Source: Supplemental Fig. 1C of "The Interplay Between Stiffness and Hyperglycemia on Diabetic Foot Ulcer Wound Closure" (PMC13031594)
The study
The authors culture adult human dermal fibroblasts (HDFa) on fibronectin-coated PDMS of two stiffnesses (about 57 kPa for normal and 90 kPa for diabetic plantar skin), in normal (5.5 mM) or diabetic-level (11.1 mM) glucose. They test how stiffness and glucose affect cell behaviour in a model circular wound.

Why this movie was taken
It is one of four phase-contrast movies (A-D), apparently one per condition. By order, C should be diabetic stiffness with normal glucose (DsNg), but the caption does not say so. Cells were grown to confluence around a 1 mm PDMS mask, which was then removed to leave a gap; time 0 is after 2 h of equilibration in the imaging chamber. Single panel, no fluorescence, 10x objective. The white dashed line is probably the wound edge, which the authors defined in ImageJ at 8 h intervals. Seven frames, clock from 00:00 to 48:00 h, so probably 8 h apart. Scale bar 500 µm.

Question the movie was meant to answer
How, if at all, does the area of the gap change over 48 h in this condition, and at what rate?

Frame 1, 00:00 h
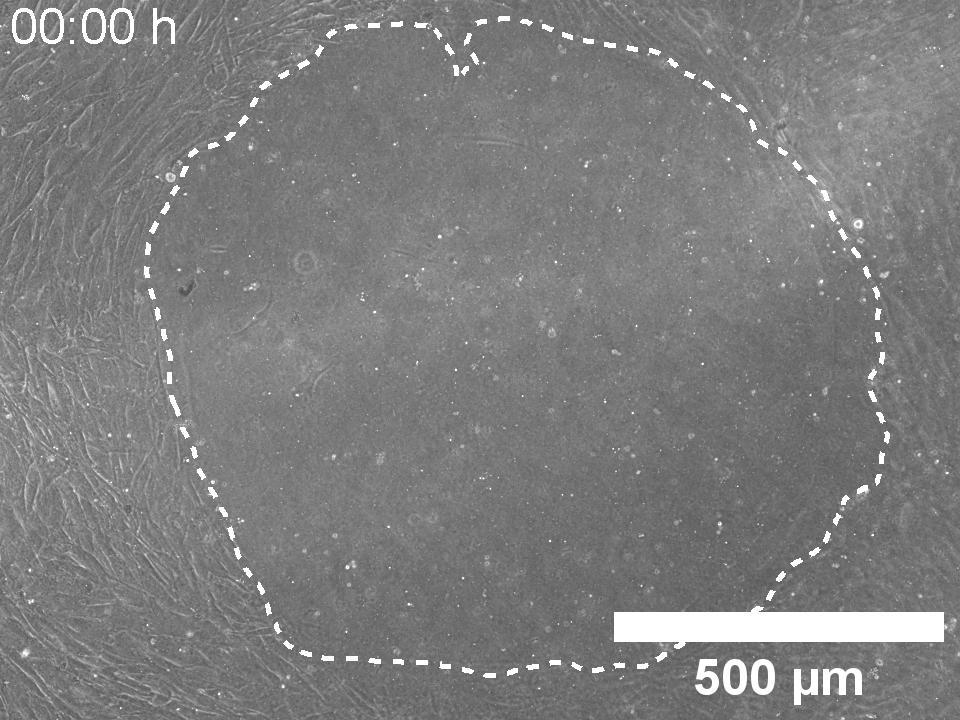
Adult human dermal fibroblasts form a confluent sheet on fibronectin-coated PDMS around bare substrate where a mask kept cells out. This models the step of wound repair in which fibroblasts repopulate lost dermis. Because the mask excluded cells rather than scraping them away, the main cue should be free space, with little debris or signal from crushed cells. In other work, fibroblasts at such an edge extend lamellipodia, grip fibronectin through integrins and pull forward with actomyosin, moving as loosely connected individuals rather than as a tight epithelial sheet; division can add cells behind them. Stiffness and glucose could alter adhesion, contractility or proliferation. This movie, probably stiff substrate with normal glucose, asks how fast the gap closes.

At time 0 the gap is essentially open, about 1.0–1.1 mm across, close to the mask's size. The surrounding fibroblasts are spindle-shaped and packed in aligned swirls; at the upper left many lie along the rim rather than pointing inward, so they have probably not yet turned toward the space. A small inward notch at the top may be an early protruding cell. A few faint elongated shapes inside could be stray fibroblasts or substrate marks. The right-hand margin is poorly resolved, so its edge is less certain.

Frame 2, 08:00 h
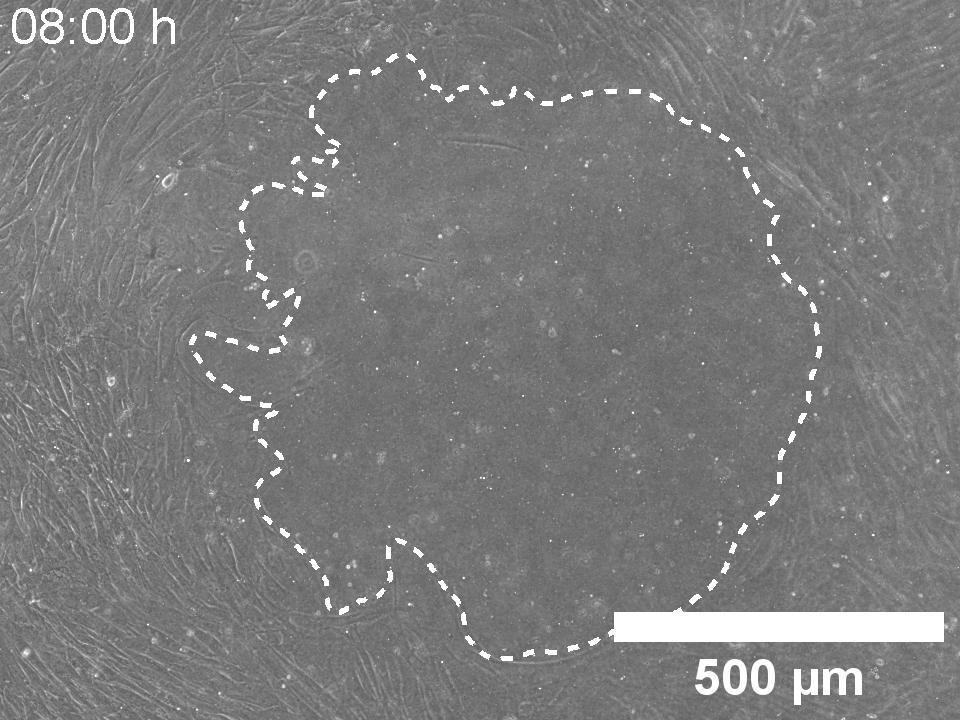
The fibroblasts have begun to invade. The outlined open area falls from about 0.87 to 0.59 mm², roughly 30% in 8 h. The front advances about 55–70 µm along the top and upper right and 85–130 µm on much of the left and right, but only about 20 µm along part of the bottom. The average, near 85 µm, is about 10 µm/h, so crawling and spreading could account for it; any contribution from division cannot be judged.

The left and lower-left margins break into lobes with deep uncovered pockets between them, as expected if individual cells or small groups lead while neighbours lag. Long thin cells or cell edges curve along the deepest left pocket and along the lagging bottom edge, lying parallel to the border rather than pointing inward. That alignment may be why these stretches lag. The right margin advances more evenly, although its resolved cells still lie largely along the rim, so inward movement there may not need full reorientation. The front is faint, probably because its cells are thinly spread, making its position approximate.

Of the faint shapes inside the gap, the upper two have not moved, so they are probably substrate marks; a crescent near the left margin is gone from its place, which fits a stray fibroblast.

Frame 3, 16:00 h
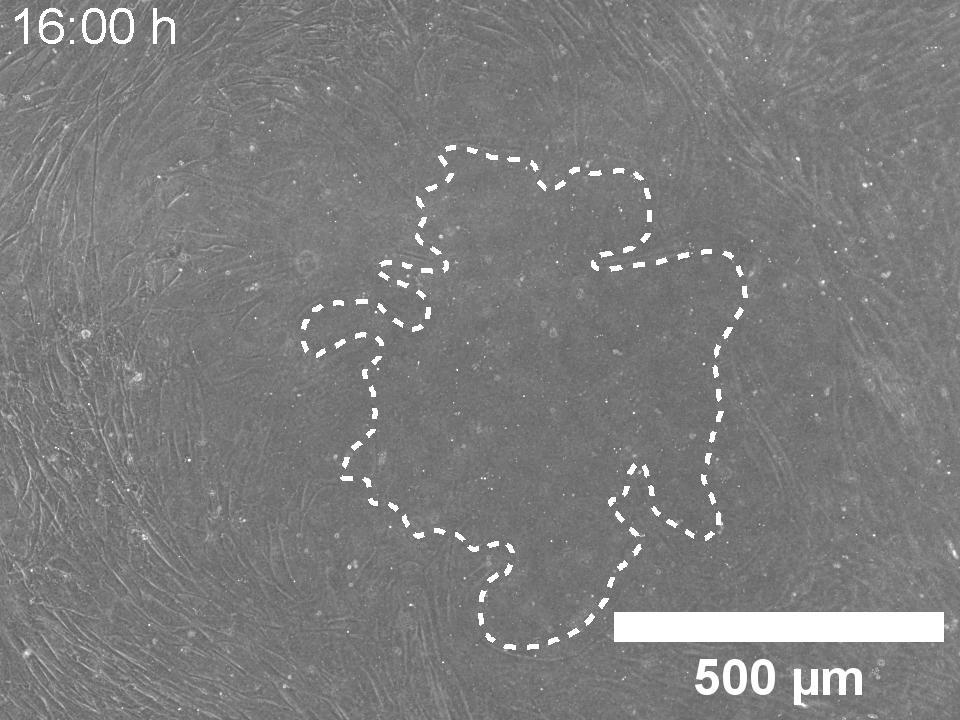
The fibroblasts keep invading, and closure has not slowed. The outlined area falls from about 0.59 to 0.29 mm², a loss slightly larger than in the first 8 h. Much of the left, top and right front moves inward about 100–170 µm, or roughly 13–20 µm/h, while the substrate marks stay put, so this is not field drift.

A slender projection about 150 µm long enters from the right, its shape and size fitting one elongated fibroblast or a pair in file; another enters at lower right. The once-smooth right margin now also breaks into leaders and laggards, supporting loosely coupled migration over a taut, purse-string-like edge around the whole gap. At the bottom the front still creeps only about 20 µm, and the pocket there narrows mainly from its right side. A thin cell or cell edge still curves along this pocket floor, so alignment parallel to the border could be holding those cells back; local crowding is another possibility.

Behind the front, fibroblasts appear sparser and more spread than in the swirls, as expected if migration outpaces division, though no divisions can be resolved.

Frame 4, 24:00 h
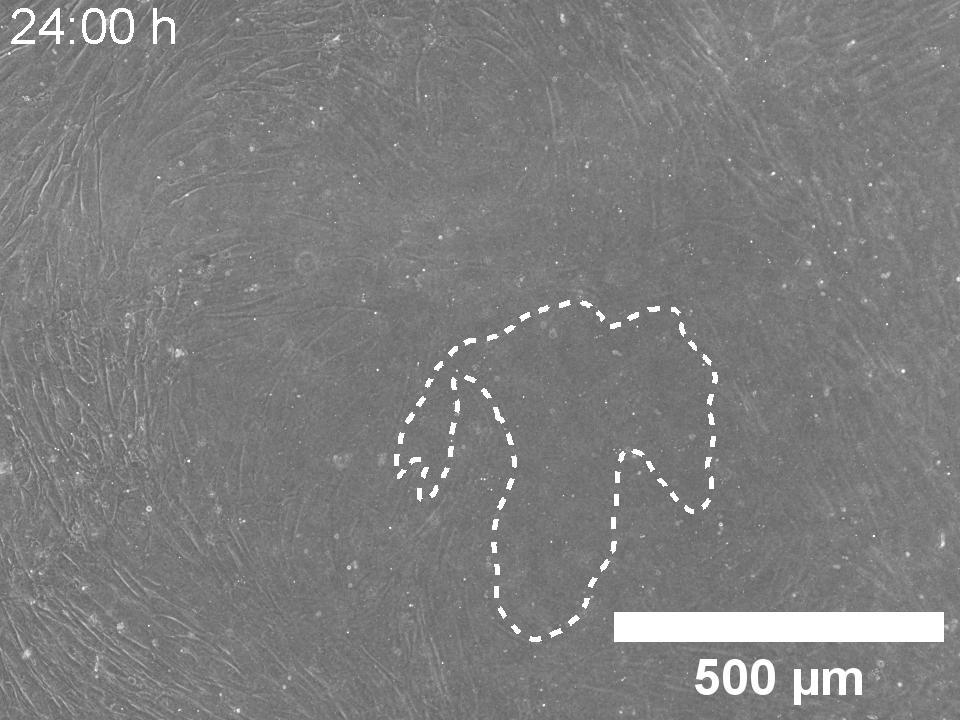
The fibroblasts keep filling the gap, but unevenly. The outlined area falls from about 0.29 to 0.13 mm², leaving about 15% of the starting area. Absolute loss is roughly half that of the previous interval. The free border is on average only about a fifth shorter, so stalled stretches of front probably contribute most of the slowdown.

The upper bay of the gap fills and absorbs the slender right-hand projection, leaving the top edge 200–280 µm lower. That need not be one front's march, since cells could also close in from the left margin and the projection. Left of the bottom pocket, a broad lobe of cells reaches almost 190 µm beyond any earlier edge, the farthest in this interval. The right edge and pocket floor barely move. Stationary substrate marks rule out field drift.

Reaching the newly covered ground by the shortest path needs at most about 23 µm/h, and mostly 15 µm/h or less. Ordinary crawling suffices: dermal fibroblasts closing an on-chip wound averaged 27 µm/h (PMC7529912). The right margin's change from advancing to nearly still suggests that individual cells pause or turn, rather than the sheet contracting uniformly. Faint streaks in the newly covered zone fit thin, elongated fibroblasts; division remains unresolved.

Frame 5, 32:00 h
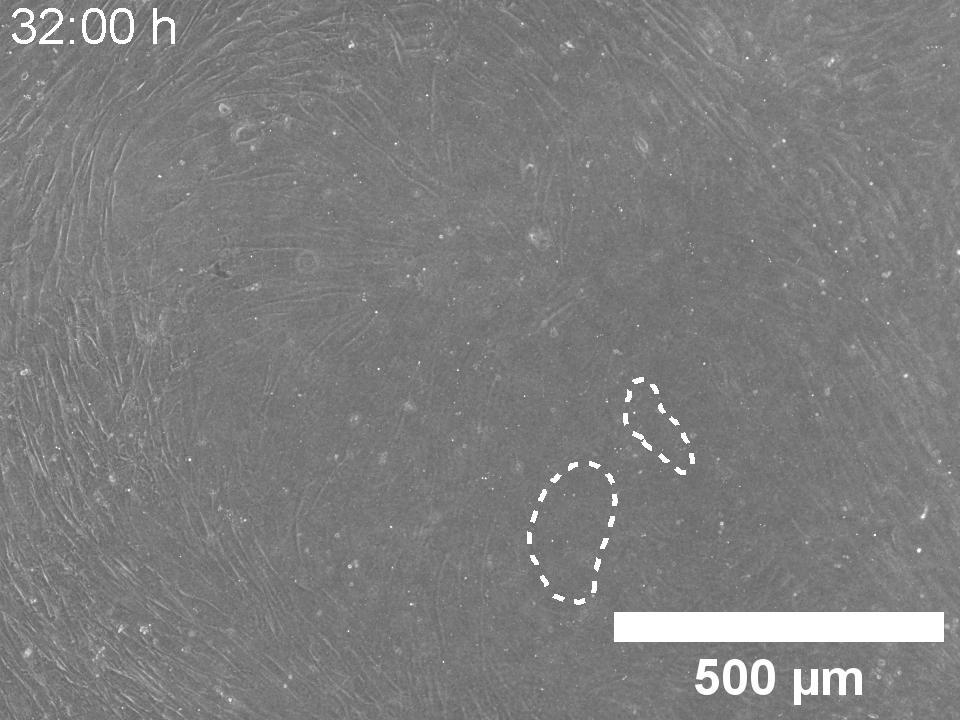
The fibroblasts have nearly closed the gap and split what remains into two islands. The outlined open area falls from about 0.13 to 0.03 mm², leaving roughly 3% of the start. Absolute loss slows again, yet about 80% of the remaining space is filled; loss drops by about a third while the free border is on average over 40% shorter, consistent with a shrinking border rather than failing motility.

Cells from the upper front meet the lobe on the right of the bottom pocket, bridging the gap, and the narrow left arm fills completely. No newly covered ground lies more than about 120 µm from an earlier edge, so 15 µm/h is enough and cells from several sides probably share the work. The right edge resumes, moving up to about 90 µm, and the pocket floor finally advances about 60 µm, so whatever held those cells was temporary. The pocket's right side now barely moves, again suggesting local pausing.

Behind the front, elongated fibroblasts already form aligned files curving in from the left. A slender, spindle-like cell also lies near the former upper front, supporting entry by elongated cells. Bright rounded bodies farther back could be dividing or detaching cells. The thin front remains faint, so the exact residual area is uncertain.

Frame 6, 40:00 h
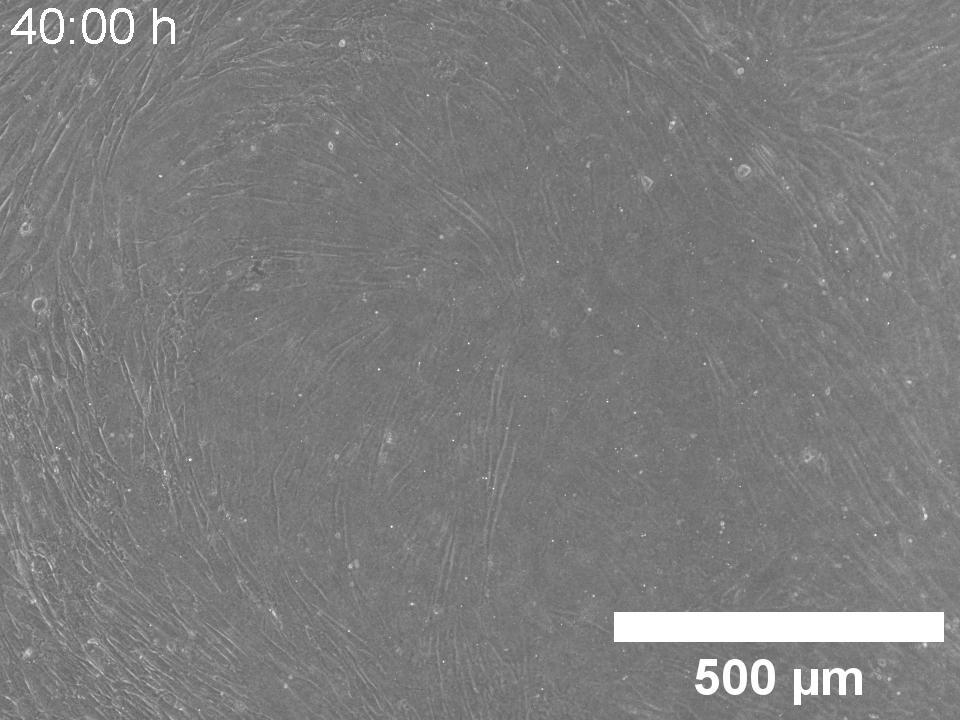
The fibroblasts appear to have closed the gap between 32 and 40 h: both islands lose their outline, so the measured open area falls from about 0.03 mm² to zero. The larger island was about 120 µm wide, so cells arriving from both sides needed to cover only about 60 µm each, roughly 7 µm/h or more. This slower minimum says little about their motility, because closure could have come early in the interval. Faint oblique streaks near the larger island fit thin, spread cells, but few cells are resolved inside either former island, where image texture still resembles bare substrate, so complete coverage rests mainly on the missing outline.

Within the repopulated area, fibroblasts form clearer aligned files, including a bundle of two or three parallel cells roughly 300 µm long just left of the former larger island. Others curve in from the left and above; the left-hand files were already present behind the front before closure. Alignment therefore probably follows local crowding and contact guidance as cells fill in, rather than being switched on by closure itself. Confluent human skin fibroblasts align along their long axes into swirls in other cultures too (PMC7719137). Rising density from continued migration or division could contribute; scattered rounded cells do not distinguish division from detachment.

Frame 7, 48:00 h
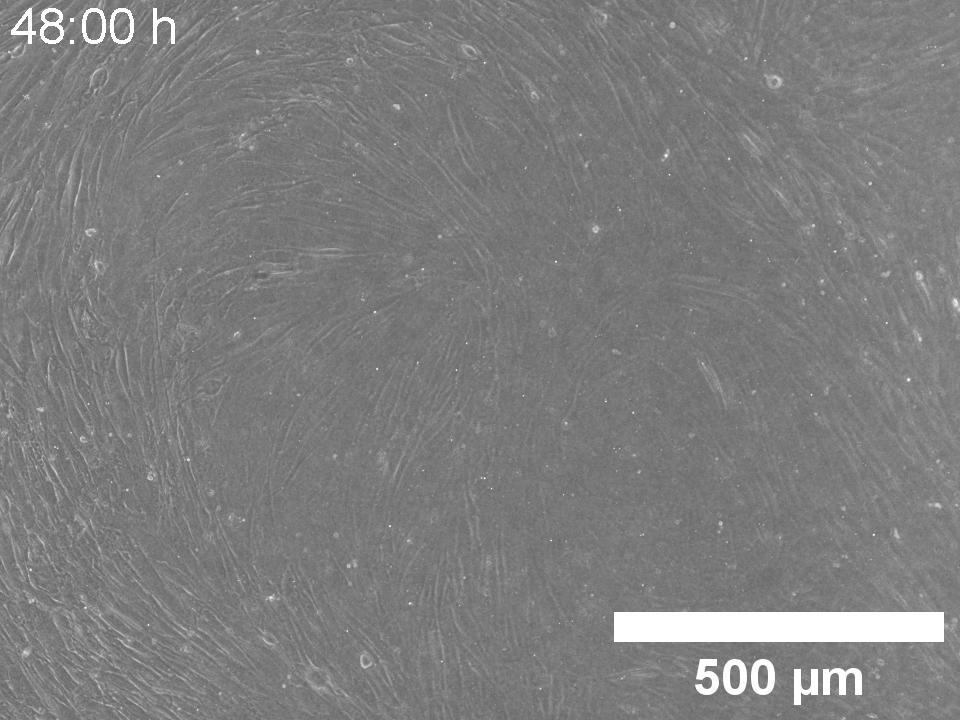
The fibroblast sheet stays closed, with no outlined gap reopening, and its cells keep rearranging. The roughly 300 µm bundle near the former larger island is no longer distinct, though shorter files of similar orientation remain close by. Files converge on the repopulated centre from the left, and a new curved group at least 120 µm long appears to its right, above a short bundle that was already there. Closure therefore did not freeze the cells: contact guidance is probably still reshaping their alignment. On the left the files are clearer and more aligned than before, perhaps because cells pack more tightly, but the right-centre remains poorly resolved, so complete coverage there still rests mainly on the missing outline.

Several rounded bodies disappear and others appear elsewhere, which fits brief mitotic rounding or loose, drifting cells; 8 h sampling cannot separate them.

Overall, the gap halves by about 12 h and closes between 32 and 40 h. Area loss is fastest early, near 0.04 mm²/h between 8 and 16 h, then slows as stretches of front stall and the free border shrinks. This movie alone cannot assign that rate to stiffness or glucose.

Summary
Adult dermal fibroblasts surround bare fibronectin-coated PDMS and invade it as loosely connected crawlers. At 0 h the open area is about 0.87 mm², and most resolved rim cells lie along the edge. By 8 h the front has advanced about 85 µm on average, and its left side is already lobed. By 16 h raggedness has spread, with slender projections and lagging pockets, so cells or small groups probably lead independently rather than closing a taut ring. At 24 h about 15% of the gap remains, mostly to the lower right of centre. Opposing fronts then meet, leaving two small islands at 32 h. No outlined gap remains at 40 or 48 h. Aligned files form behind the front before closure and keep forming and dissolving after it, probably through crowding and contact guidance. Integrin-based traction and free space are the likely drivers, but neither was measured. Division may have contributed; it could not be resolved.

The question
The gap shrinks continuously and closes between 32 and 40 h. Measured from the outlines, its area is about 0.87, 0.59, 0.29, 0.13, 0.03, 0 and 0 mm² at successive 8 h frames. Loss is about 0.035 mm²/h to 8 h, 0.038 to 16 h, 0.020 to 24 h and 0.013 to 32 h; half is gone by about 12 h. Averaged around the border, this is roughly 10 µm/h to 16 h and 7–8 µm/h afterwards. The 0, 16, 24 and 40 h frames show this best. The movie answers the question clearly for the trend, but only partly for exact rates and closure time, because thin cells make the edge faint and sampling is sparse. In the companion movies, outlines vanish by 40 h in A and 48 h in B, while two small islands remain at 48 h in D. One gap per movie, with the condition inferred, cannot show stiffness or glucose effects.

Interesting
1. The bottom front creeps only about 15–20 µm per interval until 24 h, then advances about 60 µm by 32 h. A thin cell or cell edge lies along it at 8 and 16 h but is not evident at 24 h, so alignment parallel to the border may hold it; crowding or uneven fibronectin are alternatives. The stall is fairly certain; the cause is a guess. Image nuclei and actin every 10 minutes on labelled fibronectin.

2. Upper-left fibroblasts still curve along the former rim at 48 h, while inside it on the left many files fan toward the centre. On the right, resolved invaders stay largely parallel to the rim. The original sheet may keep its alignment and pass it to some invaders but not others, as aligned scar matrix might. The pattern is moderately certain; its persistence as memory is a guess. Map orientation over time, stain collagen and fibronectin, and compare gaps started in sheets of different alignment.

3. Rounded bodies come and go, including at 40 and 48 h. They could be mitotic cells, suggesting that division raises density after closure, or loose cells. Confidence is low. Use a nuclear reporter or EdU, and compare closure with division blocked.

